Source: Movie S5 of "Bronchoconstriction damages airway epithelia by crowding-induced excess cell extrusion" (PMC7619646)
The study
The authors use living lung slices from mice, unprimed or immune-primed with ovalbumin or house dust mite (HDM) to model asthma. They add methacholine (MCH), a drug that makes the smooth muscle around the airways contract, and study how the epithelium lining the airways responds.

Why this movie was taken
It is one of the basic live recordings of primed airways given MCH, alongside movies of unprimed and other primed slices. It shows a large airway in an ex vivo lung slice from an HDM-primed mouse treated with 0.5 g/mL MCH for 15 min. The caption refers to a "top bronchiole", but nothing is labelled in the frames. The single greyscale panel looks like transmitted light (brightfield is stated for Movie S1, not for this one); no fluorescent marker is mentioned. The length of HDM priming, frame interval and scale are not given, and no clock or scale bar is visible in the first and last frames.

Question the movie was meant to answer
How do the airway and its epithelial cells behave during MCH treatment, and do any cells change position?

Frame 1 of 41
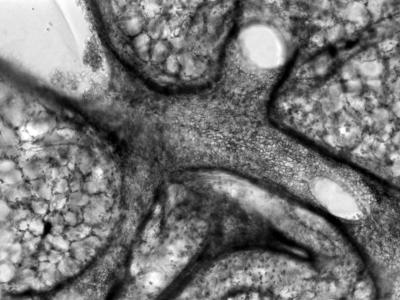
This is a branching conducting airway in a living lung slice, apparently cut along its length, so that much of its lining is seen face-on as a fine cobblestone of epithelial cells, probably ciliated and club cells. Where the wall turns edge-on, epithelium, smooth muscle and matrix overlap into thick dark borders. Alveoli surround it as a foam of thin-walled air spaces, and their septa normally tether the airway and pull it open. The pale-cored structure beneath the main branch may be an accompanying vessel, and the two bright ovals are probably openings into side branches, though trapped air could look similar.

Methacholine activates muscarinic M3 receptors on the smooth muscle, raising calcium and driving actomyosin contraction. The muscle shortens and narrows the tube, so a lining of nearly fixed area must fold, crowd or lose cells. HDM priming usually adds allergic inflammation, which can make this narrowing stronger.

At this point the branches are broad, their borders are smooth and the epithelial sheet looks continuous, consistent with little constriction, although one frame cannot show baseline tone or whether the drug has arrived. Granular clumps, perhaps shed cells or mucus, already lie beside the open space at the airway's cut end, so they cannot be credited to contraction seen in this movie.

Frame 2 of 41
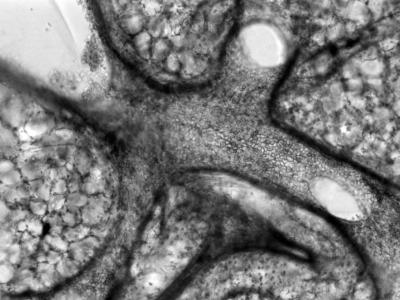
The airway opens slightly instead of constricting. The alveolar lobes on either side of it move apart, and the main branch gains about 5% in wall-to-wall width, the largest change of width yet seen. The lobes shift as nearly rigid blocks, with almost no change in their own size, so the space gained lies in the airway and the tissue around its wall. Whole-slice drift or a change of focus would not push opposite walls in opposite directions.

A widening is the reverse of what methacholine should do. The muscle may be losing tone it already had, or the septa may be pulling the tube open as the slice settles after handling or fluid exchange; transmitted light cannot tell these apart. The walls stay smooth, without the folds that shortening muscle would make.

The epithelial cobblestone in the main branch looks crisper but continuous, and it is carried along with its own wall, so this is no sign of cells crowding or changing neighbours. The clumps at the cut end keep their form.

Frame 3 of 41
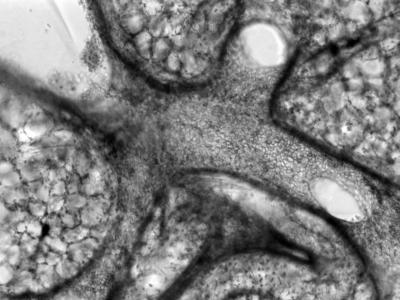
The airway keeps opening. The main branch is now about 8% wider than at the start, and the lobes facing each other across the branch point have moved further apart without stretching much themselves. The wall therefore has not shortened against the septa; it is yielding outward, as it would if muscle tone fell or if septal recoil took up slack while the slice settled.

The epithelium rides with this opening. Its cobblestone remains continuous, and the patch that is easiest to read has spread toward the oval in the main branch. The sheet is moving with its wall and probably tilting slightly through focus, so the shift does not show cells exchanging places.

At the far rim of that oval, small dark granules stand out more clearly. They were already there and do not multiply, so they are not evidence of new shedding. They could be loose cells, mucus or debris held at the edge of an opening or of a trapped air pocket.

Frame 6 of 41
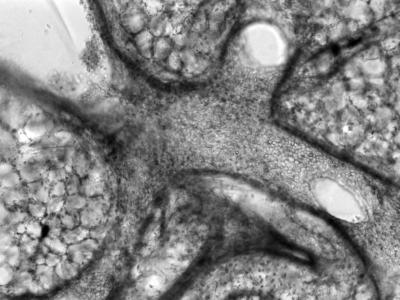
The airway is still easing open, but more slowly: the main branch gains only about another 1% in width while the flanking lobes creep outward. The oval in the main branch shifts by less than a cell width, about as far as the nearby alveoli do, so most of its movement belongs to the same opening of the tissue and needs no separate pull on the lining.

A first local difference appears in the upper branch, between its bright oval and the junction. The face-on epithelium there moves slightly toward the junction, against the outward motion of the walls beside it. The displacement is only a fraction of a cell, so the sheet may be starting to slide on the wall or simply tilting.

The dark wall borders become paler and broader while the open space beyond the cut end keeps its brightness, so the tissue itself is passing more light. Wall tilting, flattening or fluid replacing air could do this. The rest of the epithelial sheet stays continuous, and the rim granules neither spread nor increase.

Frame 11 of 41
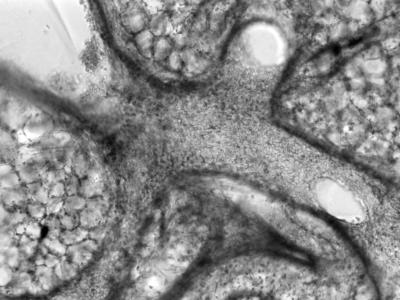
The epithelium of the upper branch is now changing position: a coherent patch of cells between the bright oval and the junction slides toward the junction. Its centre advances about half a cell width relative to the neighbouring walls, faster than before, while cells near the side walls and at the junction move much less. Neighbours keep their pattern as they go, so this is a sheet moving together, without individual cells crawling apart.

Because the front moves less than the middle, the sheet must crowd, fold or tilt near the junction. Whether cells crawl actively or a loosened sheet is pulled or pushed along its basement membrane cannot be told here. The walls beside it do not close, so local narrowing is not driving it at this moment.

The main branch widens by only about another 1%. Its lining stays nearly still and trades its rounded cobblestone for finer grain, which probably reflects focus, since alveoli away from the airway also change sharpness. The oval in the main branch grows by about a tenth, and its granules stay at the rim.

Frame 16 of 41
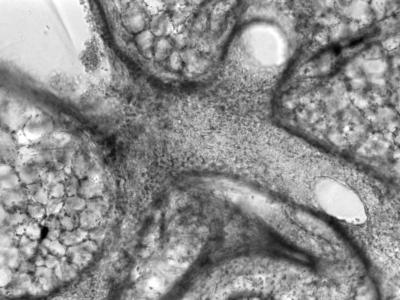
The epithelial sheet in the upper branch slides fastest in this interval, by more than half a cell width toward the junction, with its centre leading and its edges held back by the walls. The pattern of cells survives as it moves, which fits neighbours still joined by their junctions and weakens the idea of a tilt or focus shift. The lining of the main branch just ahead barely moves, so the travelling cells are closing up against it.

The airway itself does not constrict. The main branch is about 13% wider than at the start and its walls stay unfolded, so the sheet is moving inside a tube that has opened a little. If muscle force compressed this lining, it probably did so before recording; otherwise the sheet may have loosened from its wall.

The oval in the main branch fills out quickly in the first frames toward a fine line that lay just outside its rim, then holds its shape. A pocket of trapped air spreading to a new resting edge on the lining explains such a quick step better than a mouth relaxing, though a sloping rim coming into focus remains possible. The rim granules stay put.

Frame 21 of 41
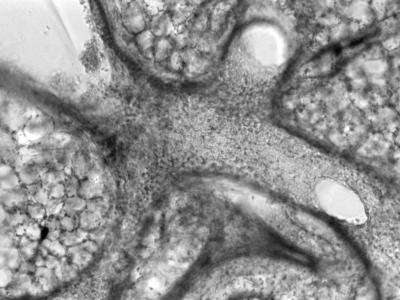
The epithelial sheet in the upper branch keeps sliding toward the junction but is losing speed. It covers nearly half a cell width here, while the walls beside it and the main-branch lining are almost stationary. Its middle still outruns its front, so cells close up toward the junction, and no gap opens behind them next to the bright oval: the lining there must be stretching, or more of it is being drawn in.

A smooth slowing fits a loosened sheet settling toward balance, or crawling cells meeting resistance from the packed lining ahead. The walls no longer spread, so the movement has outlasted the opening of the airway and is not just carried by it.

No constriction appears: both branches keep their calibre and the septa show no new stretch. In another mouse lung slice, methacholine narrowing peaked about one minute after the drug [PMC4989902]. This muscle may respond weakly, may be mechanically restrained, or may have contracted before recording. At the cut end, a small patch of material also creeps toward the open space while the walls stay put.

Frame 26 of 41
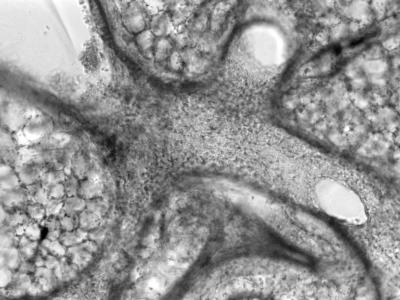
The upper-branch epithelium is still creeping toward the junction as one sheet, at roughly half its speed in the previous interval. The walls beside it hold still, so the remaining motion belongs to the lining alone. The decline from the earlier peak continues without reversal, as expected if the force driving the sheet is being spent or the packed cells near the junction increasingly resist it.

The muscle shows no visible shortening. Both branches keep their calibre, the edge-on walls neither thicken nor fold, and the septa are not stretched. If the 41 frames span the whole 15-minute treatment, which is not stated, this is about nine minutes in, late for a responsive airway to begin narrowing. Muscle held nearly isometric and muscle that is not responding look alike in transmitted light.

The lining of the main branch stays in place with only a flickering grain, which makes it a useful contrast: the movement is local, not a general loosening of the epithelium. Near the cut end the small moving patch continues toward the open space. No cell is seen leaving either sheet.

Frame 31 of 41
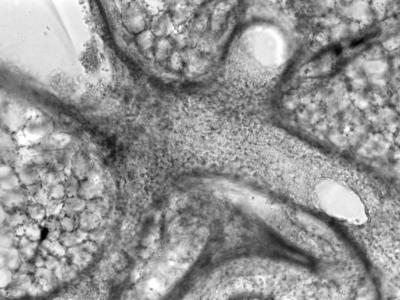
The epithelial sheet of the upper branch has nearly, but not quite, come to rest: it moves only about a fifth of a cell width toward the junction over this interval, with little difference now between its middle and its front. The cells have therefore stopped closing up as quickly, as though the sheet were approaching balance with the lining ahead of it.

The airway wall does not respond further. Both branches keep their calibre and the bordering alveoli keep the same septa and neighbours. Muscle could also narrow the tube in depth, which width would not show, but the grain of the face-on lining stays about as readable as before, making a large hidden narrowing less likely.

Where the slowing sheet meets the wall beside the bright oval, a small rounded outline has become clearer. It could be a rounded cell crowded up at the edge, or a fold or debris coming into focus; it does not visibly detach. At the cut end the other patch keeps edging toward the open space, and the clumps stay where they are.

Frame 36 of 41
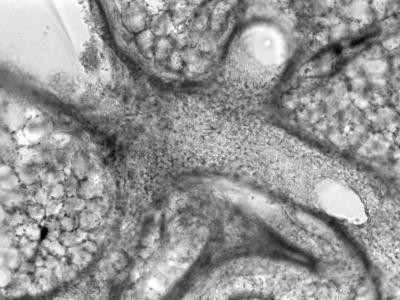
The airway wall stays still: both branches keep their calibre, the edge-on walls do not fold, and the alveoli in the angle between the branches keep their septal pattern. The upper-branch epithelium retains only a trace of its slide toward the junction, so its cells have largely settled in their new places. The small patch at the cut end continues its slow, steady creep toward the open space, so it does not share the upper sheet's slowing and may be loosely attached lining or mucus.

A new event occurs within the upper bright oval. A small, round, bright spot enters from its outer margin and travels inward toward the junction, faster at first and then slowing, while the surrounding wall stays put. It could be a droplet, a small bubble or a loose cell carried in fluid or along an air-fluid surface.

Its direction is roughly that in which the epithelial sheet slid, but it covers about three cell widths in five frames, far faster, so it is not part of the sheet. Nothing shows it leaving the epithelium, so it is not evidence of extrusion.

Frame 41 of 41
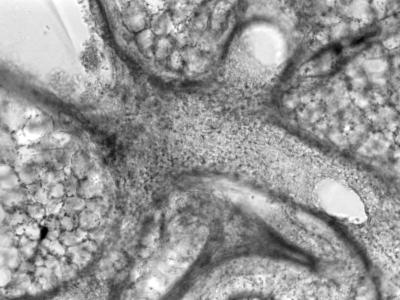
The airway ends the recording without visible constriction, slightly wider than it began, and the epithelium of the upper branch has all but stopped. That sheet keeps the position it reached, with its centre two to three cell widths nearer the junction than early in the movie; it has not sprung back. The cells have thus been relocated, though whether by crawling together or by sliding of a loosened sheet remains open.

The bright spot in the upper oval carries on along the same course, crossing from the middle to the margin beside the neighbouring alveolar lobe. It does not turn back, and it dims at the margin, where a faint bright point remains in the last frame. One continuous path fits a droplet, bubble or loose cell carried by flow or cilia, or moving along an air-fluid surface.

The muscle never visibly shortens the wall here. Weak response, mechanical restraint, or contraction before recording could explain that. The main-branch lining stays in place throughout, and no cell can be seen to leave the epithelium, though small extrusions could be hidden in its fine grain.

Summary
Methacholine should activate M3 receptors on airway smooth muscle, driving actomyosin to narrow the tube, so that its epithelium must fold, crowd or lose cells. No narrowing is seen here. Instead the airway first opens: the main branch widens about 8% by frame 3 and about 13% by frame 16 as the flanking alveolar lobes move apart, then holds. If the 41 frames evenly span the 15 minutes, which is not stated, this takes about 6 minutes. Meanwhile the epithelium of the upper branch slides toward the junction as a sheet. It starts around frames 3 to 6, is fastest near frames 6 to 16 (about 2 to 6 min), slows through frame 26 (about 9 min) and nearly stops by frame 41. Its centre travels about two to three cell widths, roughly a fifth of the main branch's width, while the main-branch lining beyond the junction moves little once the airway has opened. Cells close up near the junction because the front moves less than the middle. The early widening could be loss of tone, settling of the slice or septal recoil; any constriction that preceded it is not in the frames.

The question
The movie answers the second part: yes, cells change position. In the upper branch, which is probably the caption's "top bronchiole", the face-on lining moves together with its neighbours largely kept. The caption itself describes epithelial cells moving as a sheet there and calls this unjamming after bronchoconstriction, an occasional occurrence. The frames show the collective movement, but not the constriction before it, nor that the cells crawl. For the first part, the airway does not visibly constrict during recording, unlike another HDM-primed slice of this study, whose lumen nearly closed within 15 minutes. No extrusion is resolved, and the clumps at the cut end are present from frame 1. One airway cannot say how common the sheet movement is, and it has no untreated control.

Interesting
The sheet starts, peaks and slows within minutes, without turning back. In cultured human bronchial epithelium, compression for 3 hours triggered cooperative migration, measured 24 to 72 hours later, with cell junctions intact [PMC7542457]. The speed and smooth slowing here might instead reflect a sheet loosened from its basement membrane and recoiling or being pushed. My confidence in the movement is high; in the mechanism, low. Labelled nuclei and basement membrane, with actomyosin inhibition, would separate crawling from sliding.

A second small patch, at the cut end, creeps toward the open space at a nearly constant rate to the end, a few pixels in all, while the walls stay still. It could be lining losing its hold or mucus; my confidence is moderate for the motion and low for its identity. A mucus label would help.

The ovals may be trapped air rather than side-branch mouths. The one in the main branch steps outward to a new edge just after frame 11, and a bright spot crosses the upper one in a single direction between frames 31 and 41. I am moderately confident; focal stacks or degassing the slice would test this.

